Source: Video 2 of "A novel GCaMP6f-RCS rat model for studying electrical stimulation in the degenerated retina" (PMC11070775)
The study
The authors cross RCS rats, which have an inherited retinal degeneration (MERTK mutation), with rats expressing the calcium sensor GCaMP6f under the Thy1 promoter, mainly in retinal ganglion cells. They characterise the retina and optically record ganglion cell responses to electrical stimulation.

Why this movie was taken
It appears to be one of the ex vivo recordings. An isolated retina lies photoreceptor side down on a multi-electrode array (30 µm electrodes) and is imaged from above. In these experiments cathodic current pulses (0.1-1 ms, 10-120 µA) are given at 0.2 Hz and images taken at 10 frames per second. Grey is presumably GCaMP6f fluorescence, brighter when calcium rises; green is probably a computed overlay of fluorescence change from baseline (not explained). Single panel. Strain (GCaMP6f-LE control or GCaMP6f-RCS), age, pulse settings, electrode position, playback speed and scale are not given.

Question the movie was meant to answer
Does the fluorescence of cells in the ganglion cell layer change during the recording, and if so when, where and how far across the field?

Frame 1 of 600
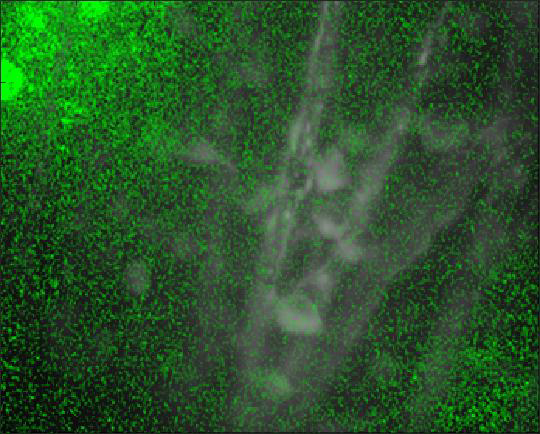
The tissue is the retina's output layer: ganglion cell bodies, with their axons gathered into bundles that run across the inner surface toward the optic disc. Normally photoreceptors drive bipolar cells, which excite ganglion cells to spike. In RCS rats, faulty MERTK stops the pigment epithelium from clearing shed outer segments and photoreceptors die, while many ganglion cells survive for some time; whether this retina is RCS or control is not stated.

The experiment asks whether current from below can replace the lost drive. A cathodic pulse can depolarise ganglion cells directly, recruit bipolar cells, or excite passing axons, whose spikes may travel back to distant somata. Spikes open voltage-gated calcium channels, and GCaMP6f brightens within about a hundred milliseconds, then fades, usually well within the 5 s between pulses.

Here GCaMP6f outlines several plump somata, probably ganglion cells, beside thin, roughly parallel axon bundles, with a fainter soma lying apart. These cells hold only resting-level signal as far as one frame can tell: the change overlay is mostly scattered speckle that does not follow their outlines. The strong, saturated overlay in one corner could be cells already active, or a baseline or illumination effect; its time course should decide.

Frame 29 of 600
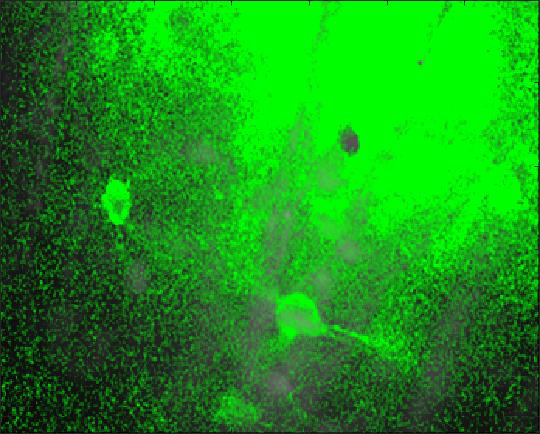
Ganglion cells respond to a marked current pulse, then burst again without one. The earlier corner signal is gone by frame 4, as a waning transient would be, and weak diffuse signals pass at frames 6–8 and 12. The stimulus is marked at frame 18. One frame later the large soma right of the bundles and a compact soma left of the central bundle brighten; by frame 20 signal spans about 70% of the field, densest left of that bundle, and the large soma shows several branching processes, probably dendrites. Most of this clears by frame 25, while the compact soma lasts to 28.

At frame 29, with no pulse marked, a different set ignites: the plump soma near the bundles' lower end, silent after the pulse, with one process; a distant soma whose ring suggests a GCaMP-poor nucleus; and a broad zone across the upper bundles. The new location, 11 frames after the pulse (about 1.1 s at 10 frames per second), suggests spontaneous or delayed network firing rather than direct excitation.

The broad patches probably mix out-of-focus dendrites and somata with scattered light. One soma stays dark inside or beside them, arguing against uniform brightening.

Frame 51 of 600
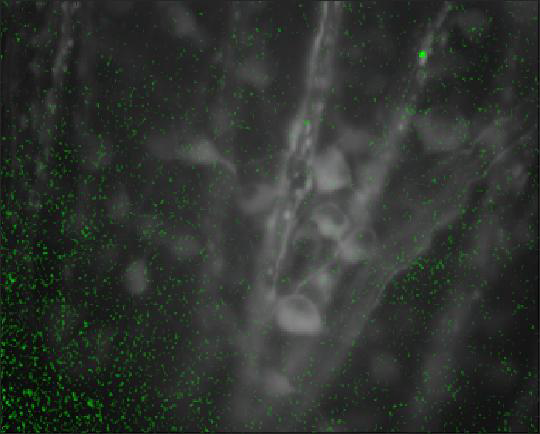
The ganglion cells' unmarked burst first grows, then clears. At frame 30 calcium signal spans about 92% of the field, more than after the marked pulse, nearly swallowing the silent soma. By frames 33–34 the plump soma, its process and the ring-shaped cell have faded, and the broad zone breaks into soma-sized patches flanking the right-hand bundle, supporting the idea that blurred cell bodies contributed to it. A lower-right cell, active beneath the haze since about frame 29, now stands out and lasts to about 37. Calcium pumps and exchangers probably restore resting levels, with GCaMP6f's slow unbinding adding to the tail.

A weaker response at frames 40–42 marks branching processes at the upper left and, faintly, the large right soma; the cells then rest through frame 51. The pulse at 18 and the unmarked onsets at 29 and 40 are spaced by 11 frames, about 1.1 s at 10 frames per second. That could be network after-bursting set off by the pulse, or an intrinsic rhythm.

The silent soma is fluorescent at rest, so lack of sensor does not explain its silence; it may be uncoupled from the stimulus or unhealthy. A bead on the right bundle stays lit, but its paired dark edge suggests slight movement rather than sustained axonal calcium.

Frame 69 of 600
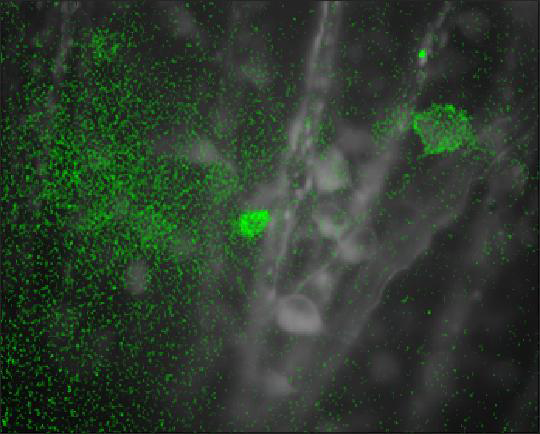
The ganglion cells break their quiet with an unmarked burst, then begin responding to the second marked pulse. Nothing stirs through frame 60. At frames 61–64 several somata around the upper parts of the bundles brighten, peaking at 62, within a broad glow probably made of blurred dendrites, deeper cells and scattered light. The familiar silent soma stays dark beside it, and the large soma right of the bundles lies in the haze without a clear outline. By frame 66 nearly all of this has cleared. No pulse precedes it since frame 18, so it is probably spontaneous.

The stimulus is marked again at frame 68, 50 frames after the first, as 0.2 Hz at 10 frames per second predicts. At 69 the same compact soma left of the central bundle and the same large soma rise together, while most somata between them stay quiet, and a diffuse zone appears on the left. Repeating the first pulse's membership, one frame after the mark, makes this evoked.

Direct excitation, bipolar drive or passing axons could each recruit such separated cells; the bundles show no clear travelling signal.

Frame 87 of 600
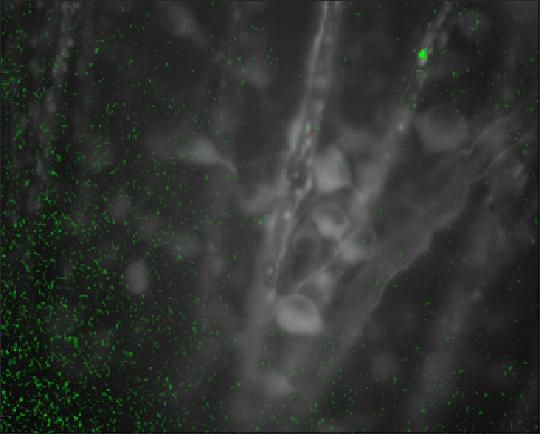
The ganglion cells peak and recover from the marked pulse, then burst again without one. At frame 70 the evoked signal spans about half the field: the left-hand zone saturates and the large soma right of the bundles shows its processes. By frame 72 both the zone and the large soma are fading, while the compact soma stays saturated and only it clearly lingers at 75–76. That stagger could reflect longer firing, slower calcium clearance or a larger peak in that cell.

At frame 77, nine frames after the pulse and unmarked, a response about equally extensive fills the upper left, reaching the field edge, so some active cells may lie beyond it. The plump lower soma fires with the same process as at frame 29, showing that calcium rises beyond its cell body. It took no part in either evoked response so far, so it seems to belong to a separate, spontaneously or network-driven group. The large right soma stays quiet.

By frame 82 nearly all of this has cleared, apart from a soma at the left field edge until 81, and frames 84–87 are quiet. A burst about a second after a pulse, as at frame 29, hints that stimulation may trigger or reset network firing.

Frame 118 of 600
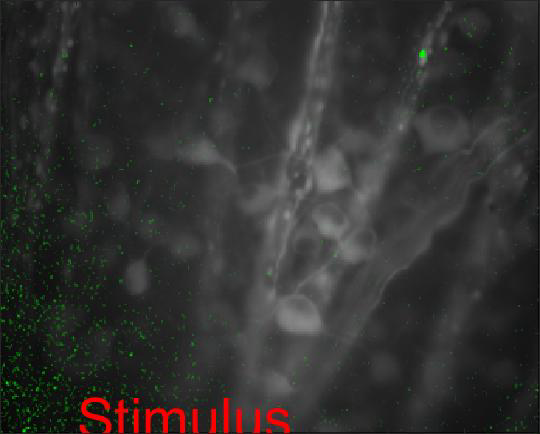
The ganglion cells fire two more unmarked bursts, then rest until the third marked pulse. At frames 88–91 the upper left brightens again, with a soma at the field edge and only a faint rim on the plump soma. At 99–101 the plump soma fires strongly with its process, together with a cell near the lower edge and a patch to the right, over only about 6% of the field. With the burst at 77, onsets are spaced by 11 frames, about 1.1 s at 10 frames per second, each covering less of the field, as a network rhythm dying away would.

A compact spot beside the far-right bundle lights at about frames 105–109, much smaller than the large somata, so possibly a process or a small cell firing briefly.

At frame 118, with the stimulus marked for the third time, neither somata nor bundles respond yet. That is not failure: spikes begin within milliseconds, but calcium entry and GCaMP6f binding need roughly another frame to show. Brief oscillatory episodes near 2 Hz are known in RCS retina at advanced ages [PMC12112346], but this rhythm is slower and the strain remains unstated.

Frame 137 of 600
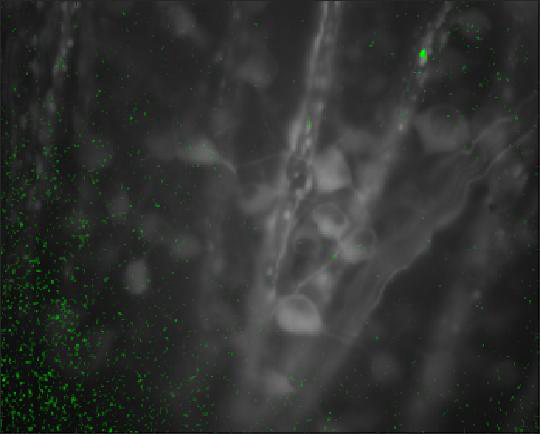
The ganglion cells respond to the third marked pulse: at frame 119 calcium rises in the large soma right of the bundles and in the compact soma left of the central bundle, and by 120 the signal peaks over about half the field, in a broad left-hand zone holding several soma-sized peaks. A lower-right cell joins weakly. The plump lower soma and the familiar silent soma between the bundles stay out, so recruitment is selective. The wide spread could reflect direct, bipolar-driven or axonal activation, which this frame rate cannot separate.

By frame 124 most of the calcium signal has cleared; the compact soma lingers faintly to 127, then the cells rest, apart from a weak signal along the upper edge at 130–131. That faint event, 12 frames after the pulse, falls where the stronger followers came after the first two pulses, so any after-bursting has nearly died out.

The same ensemble, with the same slow compact soma, answered the marks at frames 18 and 68. Such repeatability makes these responses clearly evoked and the compact cell's lag a stable feature, from longer firing, slower calcium clearance or a larger peak.

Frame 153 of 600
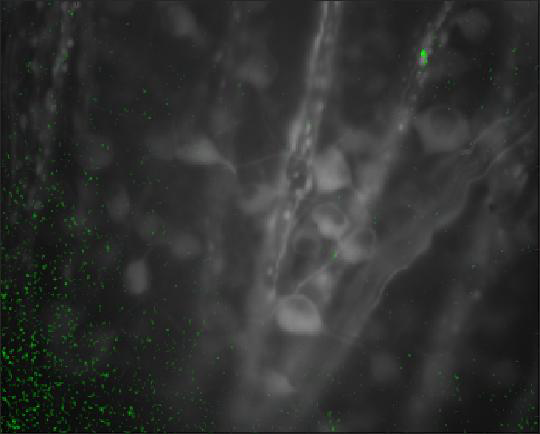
The ganglion cells stay at resting calcium throughout this interval: no soma, process or axon bundle shows a transient. The somata that answered the last pulse remain flat, so the evoked response was brief, with no visible rebound or late network burst. If acquisition ran at 10 frames per second, this adds about 1.6 s of rest. Sparse or steady tonic firing could still hide, because the overlay reports changes from baseline.

The speckle at the lower left is mostly noise amplified where resting fluorescence is low, but it is about twice as dense over one faint, rounded cell there, so a small lasting calcium signal in that cell is possible. The bead on the right bundle stays lit without spreading along it, unlike propagating axonal activity.

This silence fits the gap between 0.2 Hz pulses and argues against frequent rhythmic bursting here, in contrast to the bursts that followed the first two pulses. With pulses marked at frames 18, 68 and 118, the next should come at 168.

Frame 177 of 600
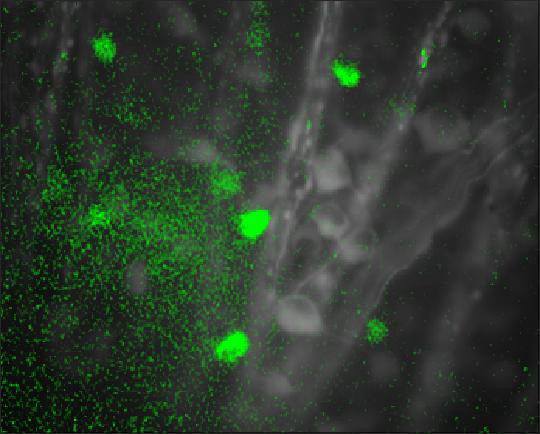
The ganglion cells answer a marked pulse with the widest calcium response so far. Nothing stirs until the stimulus mark at frame 168; one frame later signal covers about 90% of the field, and 97% at 170, strongest left of the central bundle, where earlier responses also centred. The three earlier pulses reached only about 50–70%. The jump in extent suggests stronger or longer current, recruiting more cells directly or through bipolar cells; changed network excitability is another possibility.

The saturated overlay exaggerates this spread, since blurred neuropil and scattered light can cover cells that did not fire. The isolated oval soma, engulfed at 169, is darker than its surroundings at 173 and near rest by 177, while the familiar silent soma between the bundles, nearly swallowed at 170, is dark again by 172.

Recovery varies by cell: the haze fades first, leaving discrete somata active at 177. The compact soma lingers again, now joined by others, consistent with longer firing or larger calcium loads.

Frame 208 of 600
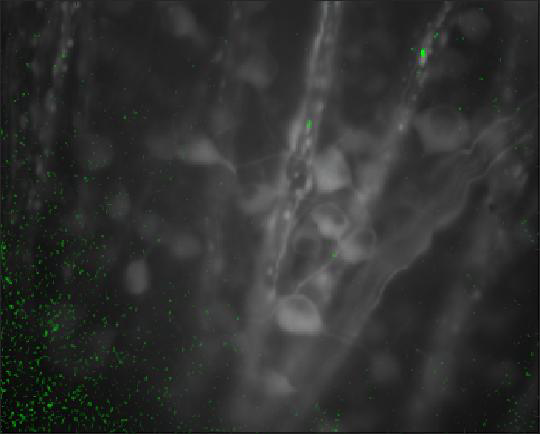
The ganglion cells are clearing the calcium left by the large response, each at its own pace. By frame 182 the haze has thinned and the upper-left soma has nearly faded; the one right of the central bundle's upper end lasts to about 186. The lower soma beside the central bundle is a trace by about 192, and the compact soma is last, still strong at 187, a dim patch at 193 and essentially at rest by 200. No new cell is recruited, and the somata stay quiet through 208.

After the previous pulse the compact soma recovered within about 10 frames; now it takes about 30. Longer firing or a larger load on pumps and exchangers could explain this, but a higher peak alone would also stay above the overlay's threshold longer.

Several persistent responders are dim at rest, whereas the brightest resting somata have already cleared. If the overlay shows relative change, low baseline favours dim cells; low resting calcium or little sensor are both possible. The compact soma, though, looks no dimmer than the large right soma that cleared quickly, so baseline is not the whole story. The next pulse is expected near frame 218.

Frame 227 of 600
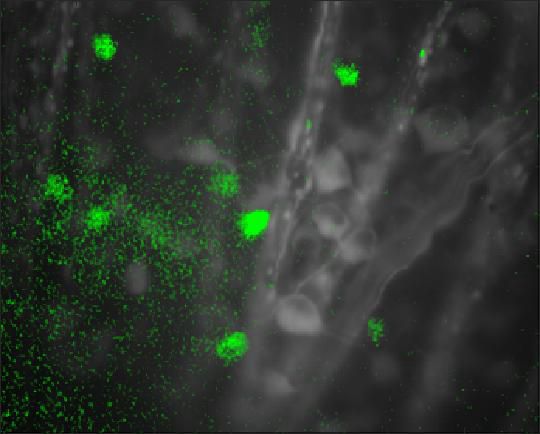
The ganglion cells answer the fifth marked pulse: they rest until the stimulus mark at frame 218, and at 219 calcium rises across most of the field, strongest left of the central bundle. The peak, about 88% of the field at 220, falls short of the 97% reached last time, so recovery over 5 s may be incomplete, or responsiveness may drop after the first pulse at this level; saturation hides peak size within the lit area. The repeated left-sided focus suggests the electrode lies beneath it.

A lower-right soma brightens with its processes, and a far-right soma shows one running off the field; both stand out from the weaker haze around them, so their signal is probably their own calcium. The familiar silent soma remains a dark core, partly covered by haze at 220.

The haze has largely cleared by 224, and the large right-hand soma fades from a faint ring to rest by 227. The lower-right cell is fading too, while the compact soma stays strongest. This recurring order favours stable differences in firing, calcium handling or resting fluorescence.

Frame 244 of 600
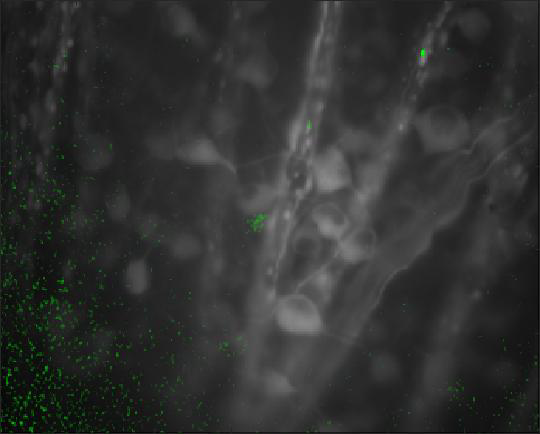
The ganglion cells are returning to rest in the same order as after the previous pulse, and at nearly the same pace. The left-hand haze and the lower-right soma are almost gone by frame 230, and the two uppermost somata by about 233–235. The soma low beside the central bundle is a trace by 235–241, and the compact soma fades steadily to a remnant at 244.

That remnant comes 26 frames after the marked pulse, much as last time, or roughly 2.6 s if acquisition was at 10 frames per second. In other neurons, GCaMP6f signals from single spikes fade much faster, so this cell probably fires a prolonged train or clears its calcium slowly. The repeatability favours a stable property of the cell or its inputs over chance bursting, though low resting fluorescence could still prolong its visibility in the overlay.

The isolated oval soma stays at rest, and no cell is newly recruited, so there is no sign of a late network burst. Full recovery before a pulse near frame 268 looks likely.

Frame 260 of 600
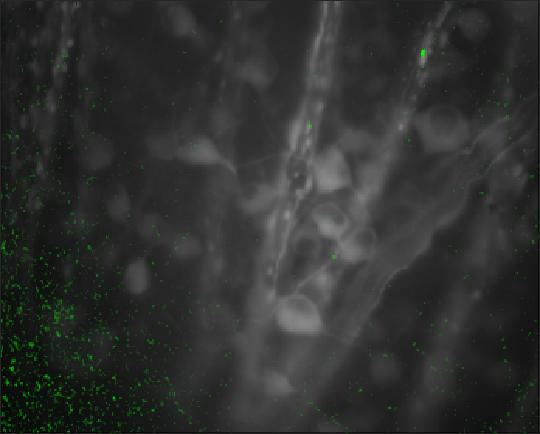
The ganglion cells finish recovering and then rest. The compact soma's remnant thins by frame 247 and is essentially gone by 249, about 30 frames after the marked pulse, much like its recovery last time. Its calcium extrusion therefore seems to keep pace with the 5 s cycle, with no visible residue to build up before the next pulse. The large right-hand soma, the plump lower soma and the isolated oval soma stay flat through 260, so no spontaneous burst appears.

The lower-left speckle still clusters over one faint, rounded cell, now about three times as dense there as around it. Noise amplified by low baseline should be weaker, not stronger, over a cell brighter than its surroundings, so this may be a small sustained calcium rise from tonic firing. Slow baseline drift is also possible, and without a clear rise and fall it is not a transient.

The pulse expected near frame 268 should thus find most cells at rest.

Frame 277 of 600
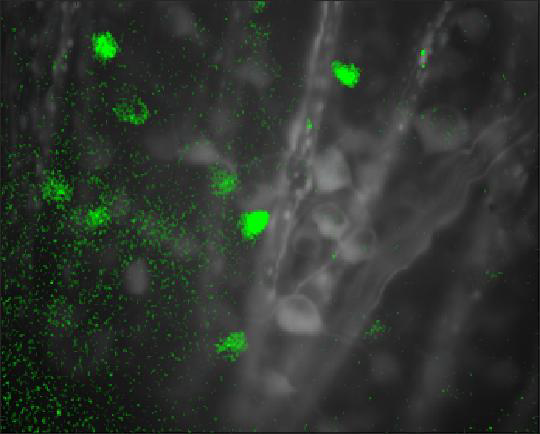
The ganglion cells answer the sixth marked pulse: they rest until the stimulus mark at frame 268, and at 269 calcium rises across most of the field, peaking near 86% at 270 and again centred left of the central bundle. Its extent matches the last response and stays below the first wide one, so any loss after that first response has levelled off.

Beyond the dense haze, the lower-right soma fills along with its processes, and a far-right soma shows one running off the field. These cells evidently carry their own calcium signal, perhaps through direct, synaptic or axonal activation. The familiar silent soma stays dark apart from haze over its edges at 270.

The lower-right cell's leftward process fades by 271, while its upward process lasts about a frame longer and its soma stays strong. High surface-to-volume ratio speeds extrusion in thin processes, though less sensor could also hide them sooner. By 274 the far-right cell has cleared and the haze has broken into discrete somata. At 277 the compact soma and two upper somata lead, repeating the previous recovery order and suggesting stable cell differences.

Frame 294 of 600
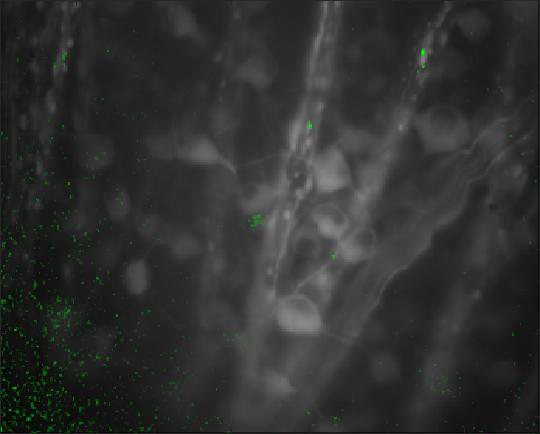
The ganglion cells are clearing the third wide response, each at its usual pace. By frame 280 the upper-left haze has thinned, and a soma whose signal formed a ring at 277, probably cytosol around a GCaMP-poor nucleus, has broken into specks. The two uppermost somata and the one low beside the central bundle are traces by 285 and essentially at rest by 288, the last of these sooner than in the two previous cycles. The compact soma shrinks to a remnant at 294, 26 frames after the marked pulse, as last cycle, so the delay is not lengthening with repeated stimulation.

Its near-steady decline, without a clear second rise, argues against separate later bursts in its tail; slow calcium clearance or gradually waning firing fits better.

The pear-shaped soma with a tapering process shows no transient here. Speckle over the faint lower-left cell persists after its neighbours recover, so it is not simply the pulse's tail; tonic calcium or baseline drift remains possible.

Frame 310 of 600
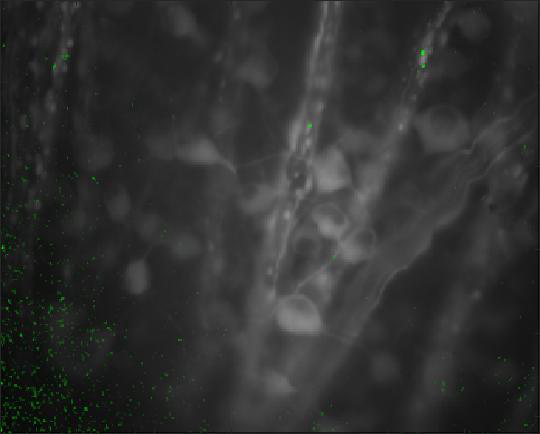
The ganglion cells complete their recovery from the third wide response and then rest. The compact soma's remnant is down to a few specks by frame 296 and gone by 298, about 30 frames after the marked pulse, just as in the two previous cycles. Across three cycles its calcium handling, or the firing that loads it, shows neither visible fatigue nor build-up. The large right-hand soma, the plump lower soma and the oval soma stay flat through 310, so no rebound or spontaneous burst appears.

Speckle over the faint lower-left cell is still clustered at 297–299, then fluctuates and is much sparser by 310, when speckle around it has also thinned. That shared change weakens my suggestion of tonic calcium in this cell and favours noise or baseline drift, although a slowly waning calcium signal could contribute.

The cells should meet the next pulse, expected near frame 318, from rest.

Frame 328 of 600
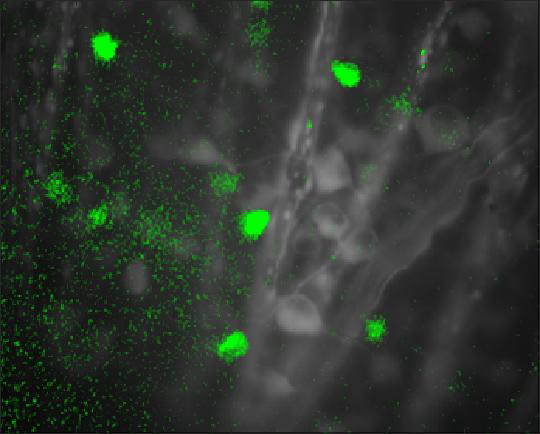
The ganglion cells answer the seventh marked pulse with a wider response than the last two. They rest until the stimulus mark at frame 318; at 319 calcium signal covers about 95% of the field and at 320 about 97%, where the two previous pulses reached 86–88%. A second step up after three pulses at the earlier level suggests stronger or longer current again, although changed excitability cannot be excluded.

At 319 the haze leaves only a speck of the familiar silent soma and at 320 covers it; by 322 it reappears dark. Signal from neighbours or overlying neuropil probably spilled over a cell that did not fire. The haze also leaves the plump lower soma quickly, so whether it responded is unclear.

The far-right cell's process stays brighter than its soma at 322, and both are nearly gone by 323, so thin processes do not always clear first; local sensor level or baseline may matter more than surface-to-volume ratio.

By 325 the haze resolves into discrete somata. At 328 the compact soma, the two uppermost somata and the one low beside the central bundle remain strong, while the lower-right cell fades, close to the earlier order.

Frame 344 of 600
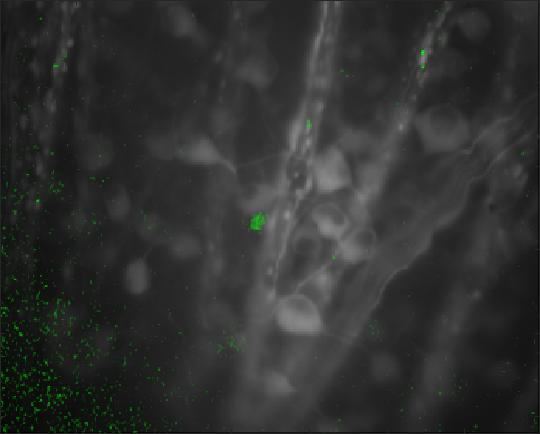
The ganglion cells are clearing the fourth wide response in the familiar order, though some cells take longer. The left-hand haze is nearly gone by frame 333 and the lower-right soma by 339. The two uppermost somata are still patches at 336 and only traces at 339–341, about 21–23 frames after the marked pulse; in the three earlier wide responses they had nearly faded by about 13–18. Because the response itself was wider this time, heavier calcium loading or longer firing from stronger stimulation is the simplest explanation, though slower clearance or a drifting overlay baseline could contribute. The soma low beside the central bundle lingers as a trace at 344, longer than last cycle but about as after the first wide response. The compact soma shrinks smoothly to a remnant at 344, about as before, so any slowing is not uniform.

Signal again clusters over the faint lower-left cell after thinning before this pulse. That fits a slowly decaying evoked rise better than tonic calcium, although noise remains possible. No new soma is recruited.

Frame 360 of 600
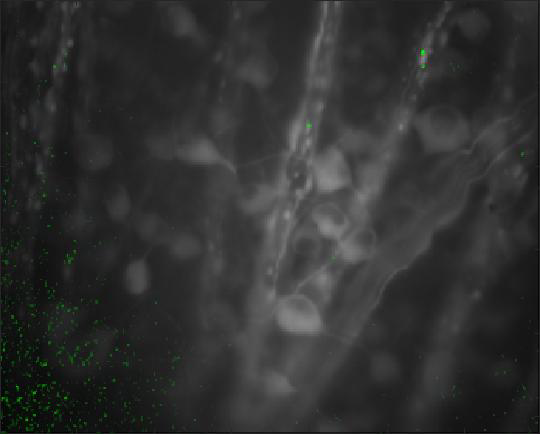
The ganglion cells finish clearing the fourth wide response and return to rest. The compact soma's calcium signal breaks into sparse specks by frame 347, is a faint trace at 349 and is essentially gone by 352, about 31–34 frames after the marked pulse. That is at most slightly later than in earlier cycles, so pumps and exchangers still reset this cell well before the next pulse. The soma low beside the central bundle keeps a few specks at 347, where it was clear by about 20 frames in the third cycle. Longer firing, heavier loading or slower clearance in that cell could explain this, although its signal is now close to the overlay's noise.

No soma or process is newly recruited through 360, so there is no visible rebound or spontaneous burst.

Speckle over the faint lower-left cell flickers from frame to frame but is on average sparser than it was a second or two earlier. A small, slowly decaying evoked rise therefore remains possible beside noise and baseline drift. The next pulse is expected near frame 368.

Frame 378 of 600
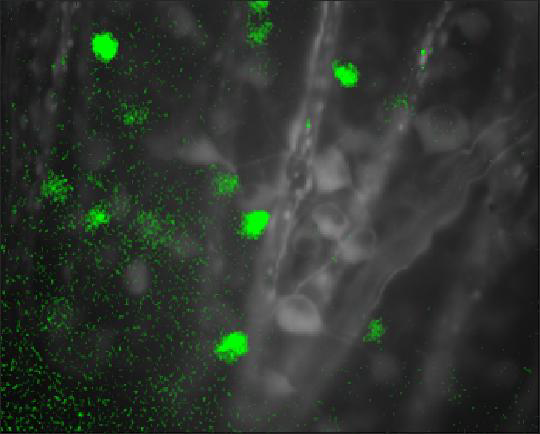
The ganglion cells answer the eighth marked pulse with a fifth wide response. They rest until the stimulus mark at frame 368, then at 369 calcium signal covers nearly the whole field, peaking near 97% as last time. So this level of stimulation is met again without visible loss of extent, although saturation still hides peak size. The familiar silent soma again emerges dark from the haze by 372.

The far-right soma, saturated with its process at 369, is only a faint patch by 372, with a thin remnant of the process still attached, much as last cycle; soma and process seem to clear almost together.

By 375 the haze gives way to discrete somata, and the large right-hand soma is nearly at rest by 378. The compact soma stays strong while a soma just above it is already fading. Such near neighbours probably receive similar current, so distance from the electrode alone is unlikely to set response duration; cell type, synaptic input, calcium clearance or resting fluorescence could. The two uppermost somata and the one low beside the central bundle also persist, as before.

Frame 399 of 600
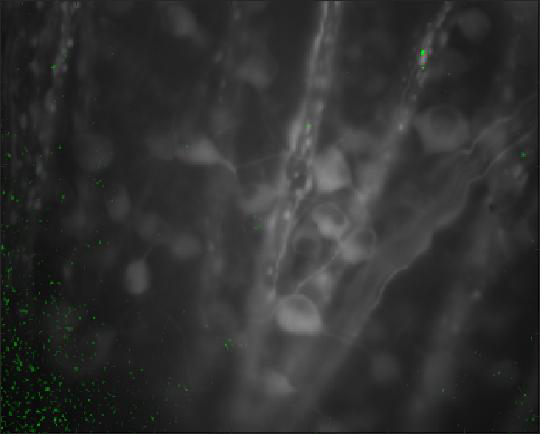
The ganglion cells clear the fifth wide response and return to rest without any new recruitment. The weakly responding left-hand somata and the cell just above the compact soma are traces by frame 381 and nearly gone by 385, as is the lower-right soma. The two uppermost somata are thin patches at 385 and only specks at 389, sooner than last cycle, which argues against progressive slowing with repeated stimulation. The compact soma is a trace at 395 and essentially at rest by 398, about 30 frames after the marked pulse.

The soma low beside the central bundle still shows specks at 395, so it remains slower than in the third cycle; heavier calcium loading is possible, but this signal is near noise.

Cells already weak at 378 vanish first, so much of the recovery order could come from different peak responses decaying similarly, rather than different clearance rates. Saturation prevents a direct test.

